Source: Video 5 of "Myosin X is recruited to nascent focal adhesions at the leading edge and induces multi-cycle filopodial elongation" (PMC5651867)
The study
Filopodia are thin, finger-like cell projections containing parallel bundles of actin filaments. Myosin X is a motor protein already known to sit at filopodial tips, and overexpressing it gives more and longer filopodia. The authors express fluorescent myosin X in COS7 cells (African green monkey kidney) together with fluorescent actin or actin-regulating proteins, and film them live.

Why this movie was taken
To follow individual filopodia over time in a live cell. The cell expresses EGFP-myosin X (shown green) and mCherry-actin (shown red), with no knockdown described. It is a single merged panel, a small cropped region (51 by 67 pixels), taken by dual-colour total internal reflection fluorescence microscopy, which shows only what lies close to the glass. Cells were on collagen-coated glass at room temperature (about 25 °C). Frames are about 1.5 s apart; the printed clock runs from 0 to 145 s. No scale is stated for the movie.

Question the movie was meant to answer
How do a filopodium, the myosin X in it and its actin behave over time?

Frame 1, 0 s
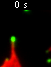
A COS7 cell is holding out a filopodium from its actin-rich edge, with myosin X concentrated at the tip. In filopodia generally, parallel actin filaments point their fast-growing barbed ends toward the tip, where subunits are added, while the bundle flows rearward and is taken apart near the base. Length therefore reflects the balance between tip assembly and this retrograde flow. Myosin X walks toward barbed ends, so it accumulates at tips, where it is thought to help gather filament ends and support elongation. Following mCherry-actin and EGFP-myosin X together tests whether the motor cluster stays with the growing end, and what becomes of both when growth stops.

At the start, the filopodium is already formed: actin narrows from a broad, cone-shaped base into a thin shaft capped by one compact myosin X cluster. The actin signal weakens toward the tip, probably because the bundle contains fewer filaments there, though a shaft tilting off the glass would also dim in TIRF. A fainter myosin X spot sits on the shoulder of the base, perhaps a nascent filopodium or a retracted one. Other myosin X clusters nearby probably cap neighbouring filopodia, one next to visible actin. A single frame cannot show whether this filopodium is growing, paused or shrinking.

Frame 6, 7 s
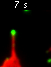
The filopodium is elongating, so assembly at its tip is outpacing any rearward flow. The myosin X cluster advances in small, fairly even steps, covering slightly more than its own width in 7 s, and the actin shaft lengthens behind it with no visible gap. The base and neighbouring clusters stay nearly in place, so this is growth of the protrusion rather than movement of the whole cell. The cluster stays compact and about as bright, which fits motors continually re-concentrating at newly formed barbed ends. These images cannot tell whether myosin X drives the growth or simply keeps up with it.

A faint patch of myosin X remains in the shaft at almost the same place while the tip moves away. It was probably left behind by the tip cluster, perhaps held at the membrane or an adhesion; it shows no clear rearward drift, though 7 s is too short to exclude slow flow. The actin cone beneath keeps nearly the same width at its neck, so the added length comes from the tip end and not from the base being drawn out into shaft.

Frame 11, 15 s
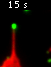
The filopodium keeps elongating at nearly the same pace, so tip assembly still exceeds rearward flow, with no sign yet of a pause. The myosin X cluster again advances by a little more than its own width, in even steps, while the base holds its place. It stays compact at the tip, so the motor is keeping up with the growing end.

Actin still reaches the cluster, but the shaft is dimmer and overlaps less with the cluster's rear. The new segment probably contains fewer filaments, or monomer labelled with mCherry is being spread over a longer bundle; the distal shaft lifting off the glass would look similar in TIRF. A faint myosin X trail now lies just behind the tip, perhaps motors lagging or arriving.

The earlier shaft patch has faded almost in place, which suggests its motors detached or dispersed rather than being carried to the base. The myosin X spot on the shoulder has shifted only slightly toward the shaft, too little to show directed transport.

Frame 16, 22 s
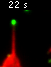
The filopodium is still elongating but has clearly begun to slow: the myosin X cluster advances only about three quarters of its own width in 7 s, at roughly 60–65% of its earlier pace. Its steps remain forward throughout, so tip assembly still outpaces any rearward flow, by a smaller margin. The cluster stays compact and bright although the actin just behind it is now faint over a longer stretch. Motor retention at the tip therefore does not track the amount of detectable mCherry-actin there, although thinning of the bundle and lifting of the shaft off the glass remain hard to separate.

At the base, the shoulder myosin X spot keeps moving outward and toward the shaft as the actin shoulder beneath it advances, and it is now speeding up while the tip slows. It is still slower than the tip, so it is probably travelling with the remodelling actin edge rather than walking freely along a bundle. In other cells, myosin X clusters slide along the edge and merge as filopodia form; no merger is visible here.

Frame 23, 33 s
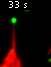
The filopodium is running out of growth. The myosin X cluster advances only about a third of its own width in 11 s, mostly early on, and is almost stationary over the last 3 s. Tip assembly has probably fallen until it roughly matches rearward flow, although both could have slowed; no fixed mark on the bundle separates these. The cluster stays compact, so slowing does not by itself release the motors. The faint trail behind it largely fades, perhaps because those motors joined the tip or dispersed.

Meanwhile the base pushes outward: the actin cone's left shoulder climbs to the shaft, filling the notch between them. The visible free shaft therefore shortens even though its tip has not retracted. The shoulder's myosin X rides this edge, now faster than the main tip, and becomes a faint streak at the neck. A small side bundle is probably zipping into the main one, or the edge is simply advancing along it. No myosin X is seen continuing up the shaft.

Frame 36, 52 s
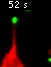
The filopodium has paused: over 19 s its tip gains less than a tenth of the myosin X cluster's width and drifts slightly more sideways than forward. Tip assembly and rearward flow are probably close to balance, although both could be slow. The motors stay concentrated throughout, so this cluster does not need net elongation to persist.

The shaft may meanwhile be delivering more myosin X. The streak at the neck disperses, then a faint patch appears mid-shaft at 39 s and just behind the tip at 42 s, before the cluster becomes slightly longer and about a tenth brighter. This fits motors walking toward barbed ends and joining the tip. The signal is so weak that separate, flickering patches remain possible.

Actin at the base keeps advancing along the shaft, mostly early, drawing the neck into a tapered cone while its right flank spreads. The free shaft therefore shortens again without tip retraction.

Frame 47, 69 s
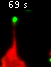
The filopodium remains paused while the cell edge around its base keeps spreading. Over 17 s the tip gains only about a tenth of the myosin X cluster's width, so tip assembly and rearward flow still look nearly balanced, and the motors hold their place at the end.

A weak myosin X patch moves outward along the shaft by roughly a cluster width between 57 and 63 s, then stalls partway and is still there at 69 s. This fits motors walking toward barbed ends in bursts; full-length myosin X in HeLa filopodia likewise mixes tipward runs with stalls (PMC5077179). It has not reached the cluster, so the faint tail behind the cluster at 66–69 s may be other arriving motors or motors being shed.

Actin in the middle of the shaft dims by about a fifth, more than the cone does, while actin right beneath the cluster holds steady and the shaft nearest the base brightens. The bundle is therefore probably losing filaments or tilting off the glass in its middle, not at its end. Both flanks push outward, with faint myosin X along the left edge, whereas the neck advances only slightly. This suggests broad, lamellipodium-like actin assembly beside the bundle rather than further zippering along it.

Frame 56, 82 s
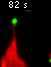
The filopodium has tipped from pause into slow retraction. Its tip hardly moves until about 75 s, then steps back toward the cell, losing roughly a third of the myosin X cluster's width by 82 s. Rearward flow now probably exceeds tip assembly, most likely because assembly has fallen further, although faster flow would look the same. The myosin X cluster stays compact and bright as it moves back with the actin end, so motors at the tip are not enough to sustain growth, and losing them is not what started this retraction. The neighbouring cluster beside visible actin also slips slightly rearward while actin at the main base moves the opposite way, which argues against whole-field drift.

More myosin X reaches the tip during this retraction. The patch stalled in the shaft persists at almost one place from 70 to 76 s, then shifts outward and meets the rear of the cluster by about 82 s. Part of that closing distance is the cluster itself coming back, but the patch moves too, so this is the clearest sign so far of motors being delivered.

The base meanwhile resumes its advance along the shaft: actin on the left flank climbs into a steeper cone, so the free shaft shortens from both ends. Faint myosin X lines the advancing flank, perhaps at barbed ends there.

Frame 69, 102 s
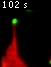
The filopodium stops retracting by about 84 s and pauses again, so the backward movement lasted only some 10 s. Its tip is then almost stationary, which implies that tip assembly and rearward flow are near balance again. Myosin X stays compact at the end throughout, so the tip complex survived that step. The motors that had reached its rear form a short tail, brightest near 85–91 s, which is gone by 102 s, probably because they joined the cluster or dispersed.

Actin brightens along the whole free shaft, by roughly a third to two thirds between about 82 and 94 s, and stays raised. The cone dims over the same time, so bleaching or a change in illumination cannot explain it. The bundle has probably gained or gathered filaments, or it has settled closer to the glass.

At the base, broad spreading has largely stalled. A faint myosin X patch on the left flank moves toward the shaft until about 88 s, then lingers there, clearest near 96 s, without visibly joining the bundle. Actin in the cone dims more in the flank than along the central ridge, probably because the flank mesh thins while the bundle's root persists; bleaching could contribute.

The neighbouring cluster slides farther rearward while the main tip holds, so each protrusion is regulated locally. Its visible actin lies outward of it, so it may be riding rearward flow along a shaft rather than marking a retracting tip.

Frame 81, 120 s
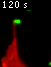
The filopodium's tip leaves its pause by growing sideways, almost at right angles to the shaft. The myosin X cluster tilts gradually from about 105 s and lies across the shaft by 117 s. Its front edges outward from about 109 s and speeds up smoothly, covering a little over half a cluster width by 120 s, while a dimmer portion still overlaps the corner. The actin shaft itself barely shifts or shortens, so this is neither whole-filopodium swinging nor ordinary retraction.

Actin turns with the motors from the start: its end hooks sideways by about 114–117 s, and by 120 s it reaches beneath the bright front. Motors are therefore not pulling off the bundle alone. Either barbed ends at the tip have started elongating in a new direction, or the thin end of the existing bundle is bending; filopodia elsewhere are known to twist and buckle as they grow (PMC8960877). A faint myosin X patch appears just behind the tip at 114–117 s and is gone by 120 s. It could be motors joining the trailing portion, but its direction is unclear.

The base hardly advances while its actin dims further. The neighbouring cluster keeps slipping rearward, so the sideways turn is local to this tip.

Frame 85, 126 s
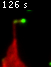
The filopodium is now growing steadily in its new direction. Its myosin X cluster advances sideways in fairly even steps, covering about its own width in 6 s, which matches the early elongation rate. The actin that had already turned the corner lengthens with it and spans the whole distance from elbow to cluster, while the original shaft keeps its length. Actin assembly beneath the motors now looks much more likely than simple bending, because bending alone would use up shaft length. A long pause had therefore left the tip complex able to restart growth.

The cluster splits as it goes: most myosin X moves with the tip, while some stays at the elbow and dims, much like the patch left behind during early growth. These motors are probably detaching, dispersing or walking to the tip. The elbow itself shows no clear rearward slip, so it may be anchored to the substrate, or flow there may be slow. Whether the old bundle turns or new filaments branch from its end cannot be resolved.

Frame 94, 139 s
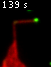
The filopodium is in sustained growth along its new heading. Its tip advances about two and a half myosin X cluster widths in 13 s, in fairly even steps at a pace similar to, or slightly faster than, early elongation. Actin spans the whole distance from elbow to cluster throughout, so an actin-containing segment is being built beneath the motors.

The new segment's actin looks brighter than the old shaft's, so it may contain more filaments or lie closer to the glass. The elbow holds laterally, probably braced by adhesion, but it slips slightly toward the cell, so any anchorage is incomplete. The cone's neck and left flank also recede slightly, perhaps through rearward flow while edge assembly is weak.

The tip grows this fast while losing motors: its cluster stays compact but dims by about a fifth, and myosin X at the elbow fades to a weak remnant over the same seconds. Motors leaving the elbow are therefore not visibly replenishing the tip; some are probably left along the new segment, where faint patches trail the cluster, or detach, and some lift off the glass cannot be excluded. In U2OS cells, smaller myosin X clusters also advance faster than larger ones (PMC11527427).

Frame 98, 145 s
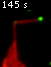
The filopodium is still elongating along its new heading when the movie ends, so tip assembly continues to outpace rearward flow. Its myosin X cluster advances a little less than one cluster width in 6 s, slightly more slowly than just before, while bearing slightly more outward from the cell. The elbow barely moves and the original shaft keeps its length, so growth remains confined to the new segment.

Actin still follows the cluster but overlaps less with it, and the segment is now brighter near the elbow than near the tip. This repeats the gradient seen during early growth, probably because older parts of the bundle gain filaments; tilt remains possible. The cluster shows no further dimming, so motor retention now keeps pace with growth. A weak mid-segment patch may shift outward by 144 s, but it is gone at 145 s, leaving delivery along this segment unproven.

Over the whole movie, myosin X stayed concentrated at the tip through growth, pause, brief retraction and redirection. The cluster ends about a third dimmer than during early growth, partly perhaps through bleaching, yet extends at a similar rate. Its presence therefore marks a tip able to resume growth, rather than its amount setting the elongation rate by itself.

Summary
A filopodium's length reflects the balance between actin assembly at its tip and rearward flow with disassembly toward its base. Myosin X walks toward barbed ends and so gathers at the tip. From 0 to 15 s, this filopodium elongated by roughly one myosin X cluster width every 6 s, and actin followed without a visible gap. Growth slowed by more than a third from 15 to 22 s and had almost stopped by 30 s, probably because assembly and flow came close to balance. Between about 75 and 84 s the tip slipped back slightly, then paused again. Meanwhile the actin-rich edge advanced along the shaft, shortening its free part from the base, and after about 85 s actin in the free shaft brightened. From about 105 s the myosin X cluster tilted, and by 114–120 s motors and actin together had turned almost at right angles to the shaft. The new segment grew until 145 s at a pace similar to early elongation. The original shaft persisted, and a faint myosin X remnant marked the elbow.

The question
Partly answered. The movie clearly shows that this filopodium alternates between growth, pause, slight retraction and redirected growth. Myosin X stays concentrated at its leading end throughout, and actin extends with the cluster (0–22 s and 114–145 s). The cluster persists through the pauses (33–73 s and 84–105 s), so its presence is not sufficient for continuous elongation. It also dims by about a third between early growth and the end while the growth rate stays similar, so its amount does not simply set the rate. One weak patch moves outward along the shaft and meets the cluster's rear by about 82 s, which supports delivery of motors to the tip. Whether myosin X causes the growth remains open: this is one filopodium with overexpressed motor and no knockdown. Filament flow was not resolved, and complete retraction did not occur.

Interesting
First, the tip restarts almost perpendicular to an intact shaft (114–145 s), more sharply than the gradual curves of filopodia in other movies of this study. Stored tip machinery may reorient a bendable bundle end, or new filaments may branch there. The turn is certain; its mechanism is not. Super-resolution or electron microscopy of the elbow, with and without Arp2/3 or formin inhibition, could distinguish these.

Second, some myosin X stays behind at the elbow and is still visible at 145 s. Because myosin X can bind integrins, it may mark an adhesion bracing the turn, although the elbow slips slightly. I have low to moderate confidence in this, since slowly dispersing motors would look similar. Imaging talin or kindlin, which filopodial adhesions contain while lacking paxillin (PMC8456781), or using an integrin-binding mutant, would test it.

Third, the actin edge climbs the shaft during the pause (compare 22 and 82 s), so the filopodium may guide edge advance. I am confident of the advance but not of guidance, and the edge recedes somewhat after 120 s although the shaft remains. Many filopodia could be compared, with local severing of the shaft to see whether the edge stops.

